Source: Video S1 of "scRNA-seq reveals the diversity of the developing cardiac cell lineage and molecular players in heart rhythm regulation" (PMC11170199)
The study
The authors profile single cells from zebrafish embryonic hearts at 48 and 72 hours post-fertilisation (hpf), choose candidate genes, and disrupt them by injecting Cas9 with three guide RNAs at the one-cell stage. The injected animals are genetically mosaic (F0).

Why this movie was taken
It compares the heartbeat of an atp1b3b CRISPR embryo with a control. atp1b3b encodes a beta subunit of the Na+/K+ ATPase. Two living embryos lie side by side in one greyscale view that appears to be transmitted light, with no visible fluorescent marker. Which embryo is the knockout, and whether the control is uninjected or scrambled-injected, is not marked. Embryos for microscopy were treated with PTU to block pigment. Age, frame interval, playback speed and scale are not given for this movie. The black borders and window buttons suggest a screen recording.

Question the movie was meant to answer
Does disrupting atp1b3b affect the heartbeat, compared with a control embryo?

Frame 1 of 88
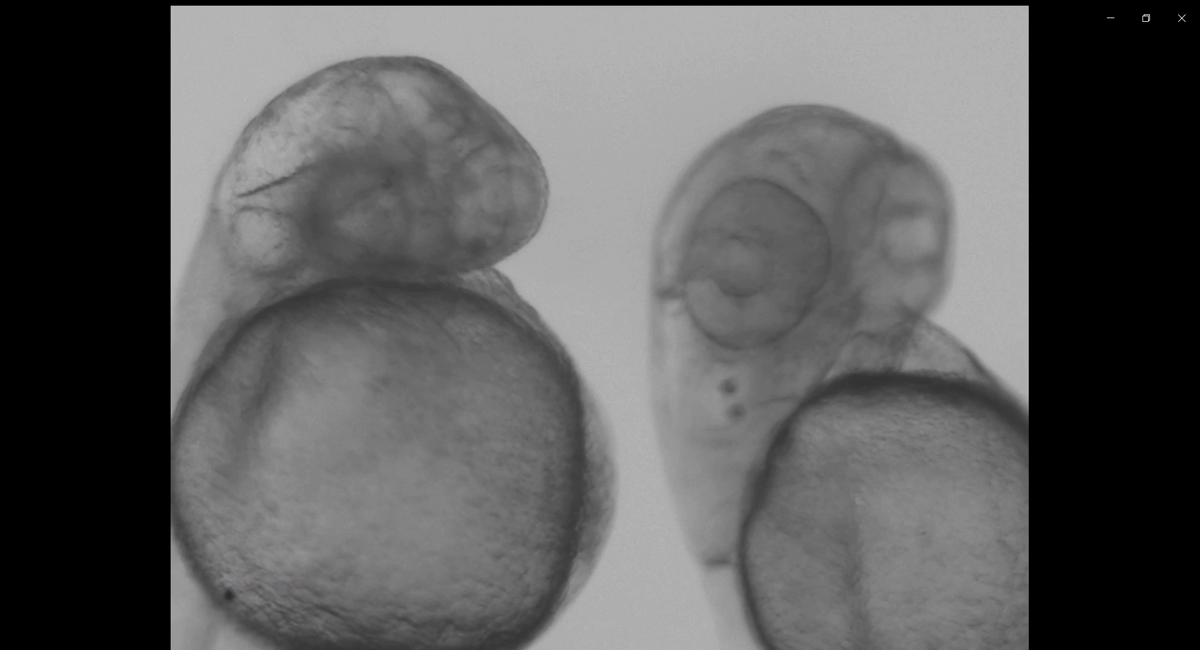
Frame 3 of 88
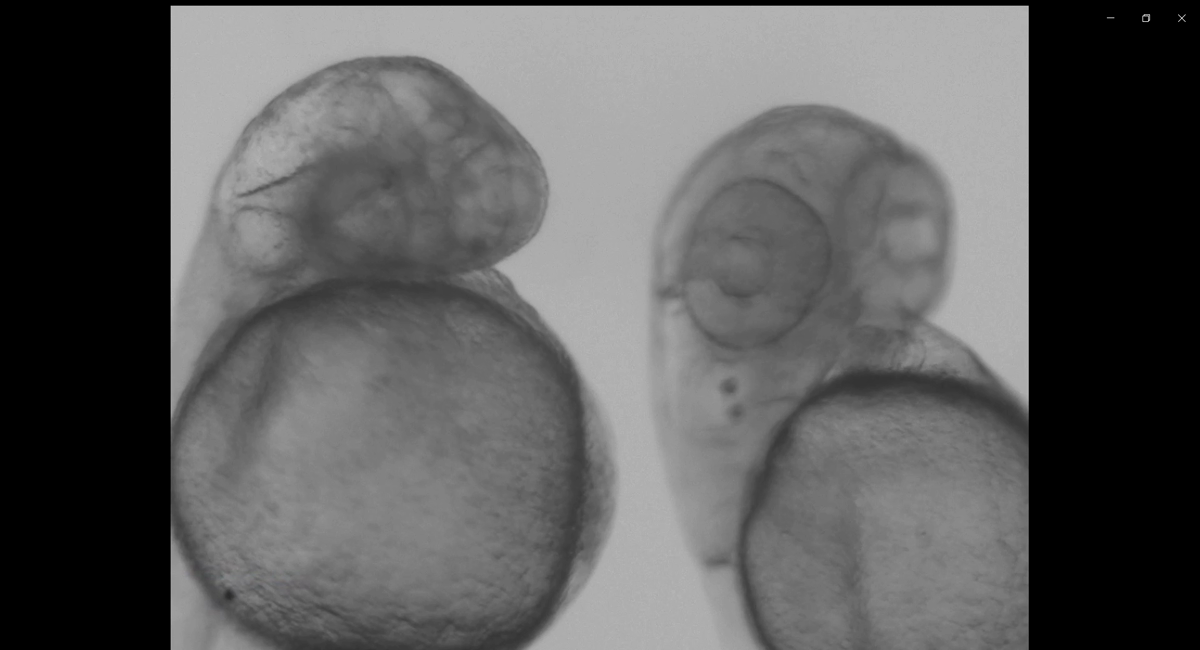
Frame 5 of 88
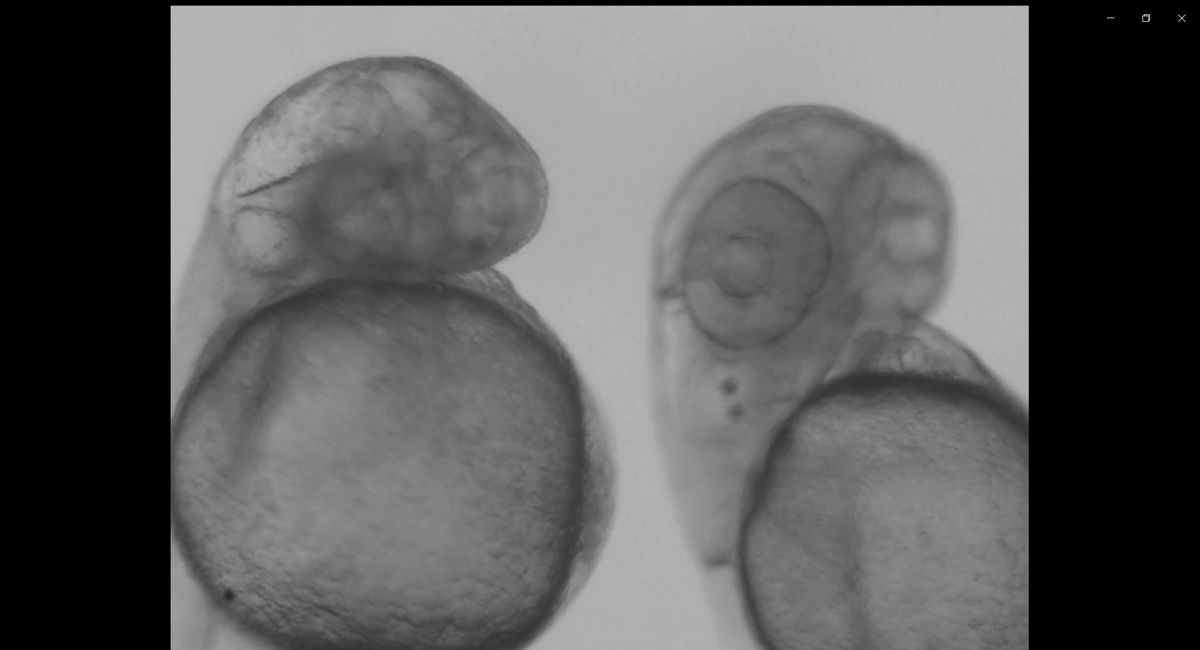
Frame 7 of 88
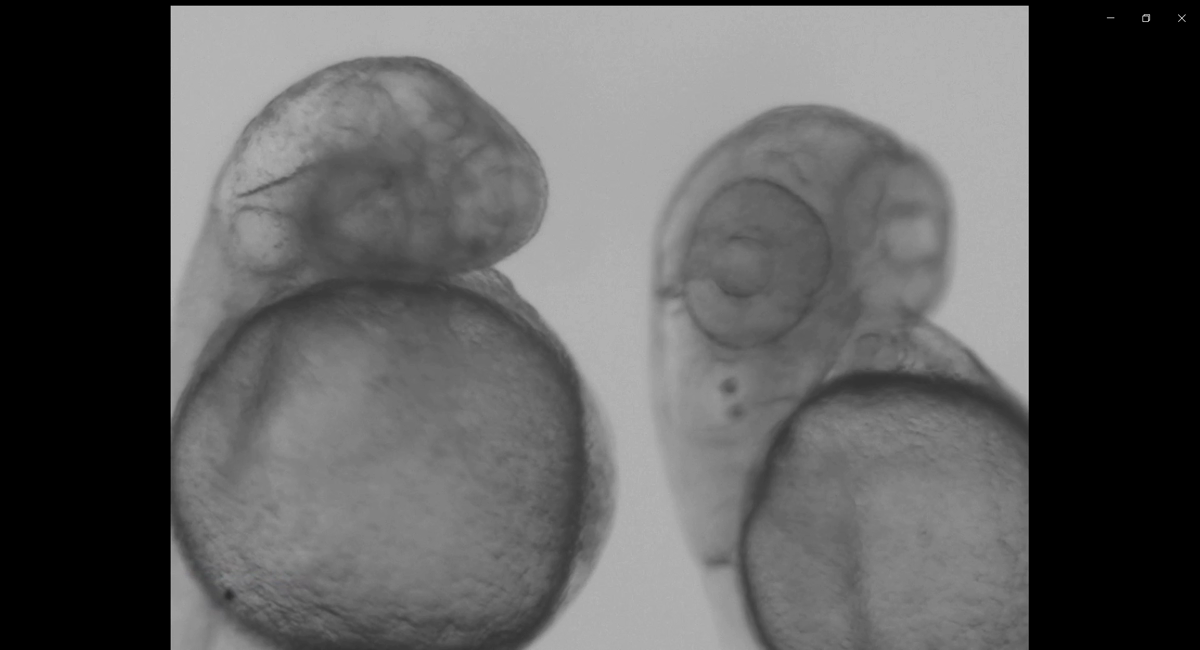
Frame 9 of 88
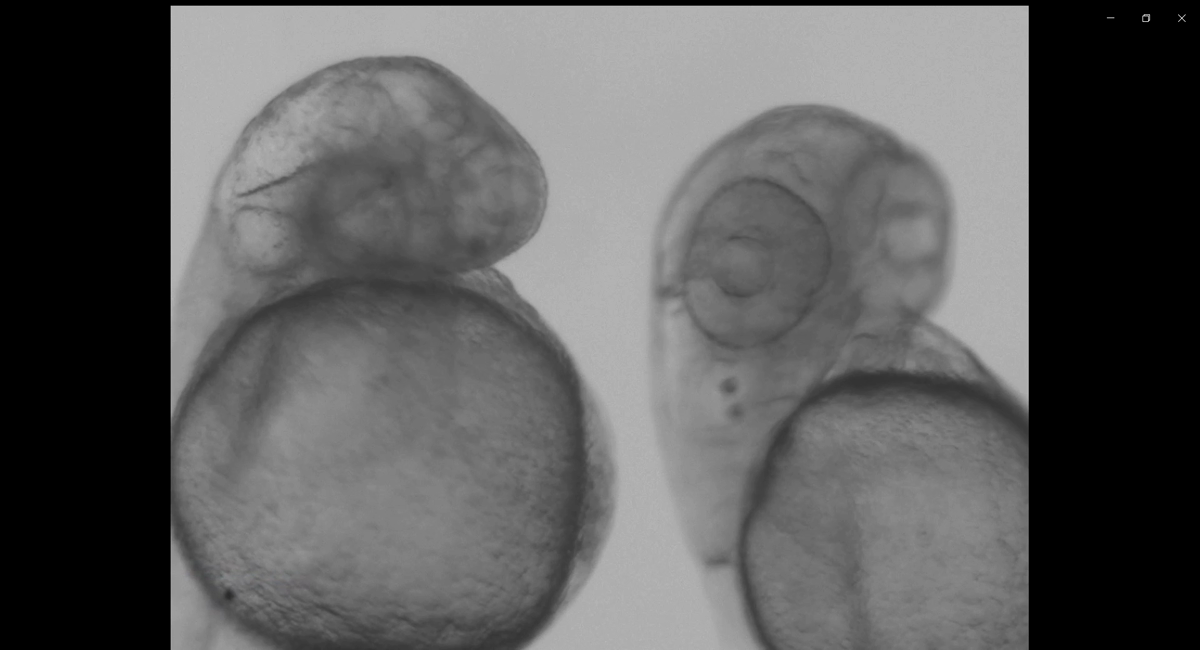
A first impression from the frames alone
The two hearts keep regular but clearly different rates. The outlined-eye heart withdraws its front compartment about every 8.6 frames; the kymograph shows pale gaps near frames 2, 11, 19, 28, 36, 45, 53, 62, 71, 79 and 88. My notes put the other heart's contractions near frames 9, 23, 38, 52, 67 and 81, about 14.4 frames apart. Shared frames rule out a playback artefact, so the rate ratio is about 0.6. Weaker Na+/K+ pumping in pacemaker cells could slow firing, but that is inference. Genotype is unmarked and there is one mosaic animal on each side.

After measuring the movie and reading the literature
One embryo's heart beats 40% slower
In one shared view, two zebrafish embryos' hearts beat steadily at rates in a 0.6 to 1 ratio, and slower beating after atp1b3b disruption is what the paper itself reports, although this pair differs more than its group medians do.

The two hearts beat at different, steady rates. The right heart, in the embryo with the outlined eye, repeats every 8.60 frames and the left every 14.34. Timing single beats gives a ratio of 0.597, with an error of 0.003 that applies to these two hearts only. Six slow and ten fast beats were timed. Both periods hold in each half of the movie. The left heart carries none of the right heart's rhythm, in a test that detects it when added at one tenth strength. Both animals share every frame, so playback cannot create the difference. The reader's beat times are right to within about a frame.

Could the slow rate be a ventricle missing alternate beats? Some evidence pointed that way: 15 of 72 small regions of the left heart flicker at half the slow period, against 0 of 100 on the right. However, the two halves of those cycles are unequal. Measured as wall movement, not brightness, left and right hearts look alike (11.5% and 9.9% dominated by the double rate), and each slow cycle has one active and one quiet half. Edges passing the same pixel twice are the likelier cause. A weak extra atrial beat remains possible.

The colec10 movie shows the same kind of pair, ratio 0.58. It is another gene and does not replicate atp1b3b.

The source paper already reports the main result and cites this movie: at 48 hpf, a median of 118 bpm in atp1b3b knockouts against 146 in scrambled-injected siblings. At 72 hpf the difference is not significant. The paper implies that the left embryo is the knockout; no label proves it.

The movie adds one caution. Its ratio is well below the 0.81 ratio of medians. Against a median control it needs a knockout near 88 bpm, where I can see only one or two points in Fig 4E. The pair is best read as an extreme example. That it was chosen for this is inference.

Why the heart is slow is untested. Weaker pumping in the pacemaker is plausible: expression within the heart is sinoatrial, and loss or knockdown of other pump subunits also slows zebrafish hearts. The slow embryo may look younger, though it is tilted. Published wild-type rates suggest that even a day's delay gives only about 0.77, so delay could contribute but not suffice.

Verdict: real and already published; mechanism and genotype are untested here, and the effect size is not representative. Genotyped, stage-matched stable mutants with chamber-resolved imaging and a guide-resistant rescue would settle it.

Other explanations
(1) Playback artefact (<2%): both hearts share each frame; cross-talk test negative, with a working positive control. (2) Developmental delay (about 25% contributor, 5% sole cause). FOR: the slow embryo's head looks more bent over the yolk and its eye is less clear; tilt and focus differ, so stage could not be measured. AGAINST as sole cause: wild type elsewhere 106 bpm at 24 hpf and 137 at 48 hpf, giving only about 0.77; and knockouts in Fig 4F have no gross abnormality that I can see. (3) 2:1 atrioventricular block, the atrium beating every 7.2 frames (about 7%). FOR: the half-period boxes on the left. AGAINST: unequal half-cycles, displacement harmonics like the right heart's, and a quiet half of each cycle. Edges sweeping past a pixel twice explain them better. A weak atrial beat is not excluded: the injected chamber was clear at full and half size but faint at one tenth. (4) Temperature or anaesthetic (<5%): shared dish; prior handling unknown. (5) Ordinary variation (about 5%): lowest over highest uninjected in Fig 4E is about 112/160 = 0.70. (6) Reversed labels (about 5%). (7) General injection toxicity: scrambled injection did not lower rate, but it makes no genomic cuts, so DNA damage is uncontrolled. Contributions can overlap.

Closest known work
PMC11170199 (opened): same gene, claim and movie. Left as new: only the measured ratio of this pair and that it exceeds the median effect. PMC8487553 (opened passages): zebrafish sinoatrial ring; atp1a1a.2 morpholino lowers 72 hpf rate from 128 to 111 (2 ng) and 119 bpm (4 ng), not ordered by dose; alpha subunit and knockdown instead of beta and CRISPR. PMC4973367 (opened passage): atp1b1a (psoriasis) mutant, another beta subunit, mildly slower at 33 hpf and more at 50 hpf; stable mutant. PMC13262856 (opened passages): wild-type rate by stage and temperature; used for the delay rival. PMC8919049 (opened by keyword): zebrafish sinoatrial automaticity; no sodium-pump passage found. PMC7793621, PMC8570140: listings only, F0 methods.

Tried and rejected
My first statement that second-harmonic share was equal in both embryos is withdrawn: it depended on wide boxes, and tighter heart boxes gave 22% v 9%. I then tested for a hidden double-rate chamber by folding, wall displacement and motion energy and did not find one, with weak beats unexcluded. Whole-frame differences were too noisy to find repeats. Slow background flicker in frames 1-20 between the heads has neither heart's period. Left yolk-rim signal was too irregular for rates. mmc20 outside the hearts gave inconsistent periods (body shift, yolk flow), so only heart-region fits were used. No bpm was calculated: 34 fps is documented for 72 hpf fluorescent recordings, not for this screen capture. Stage landmarks were not measured because the embryos are tilted differently.

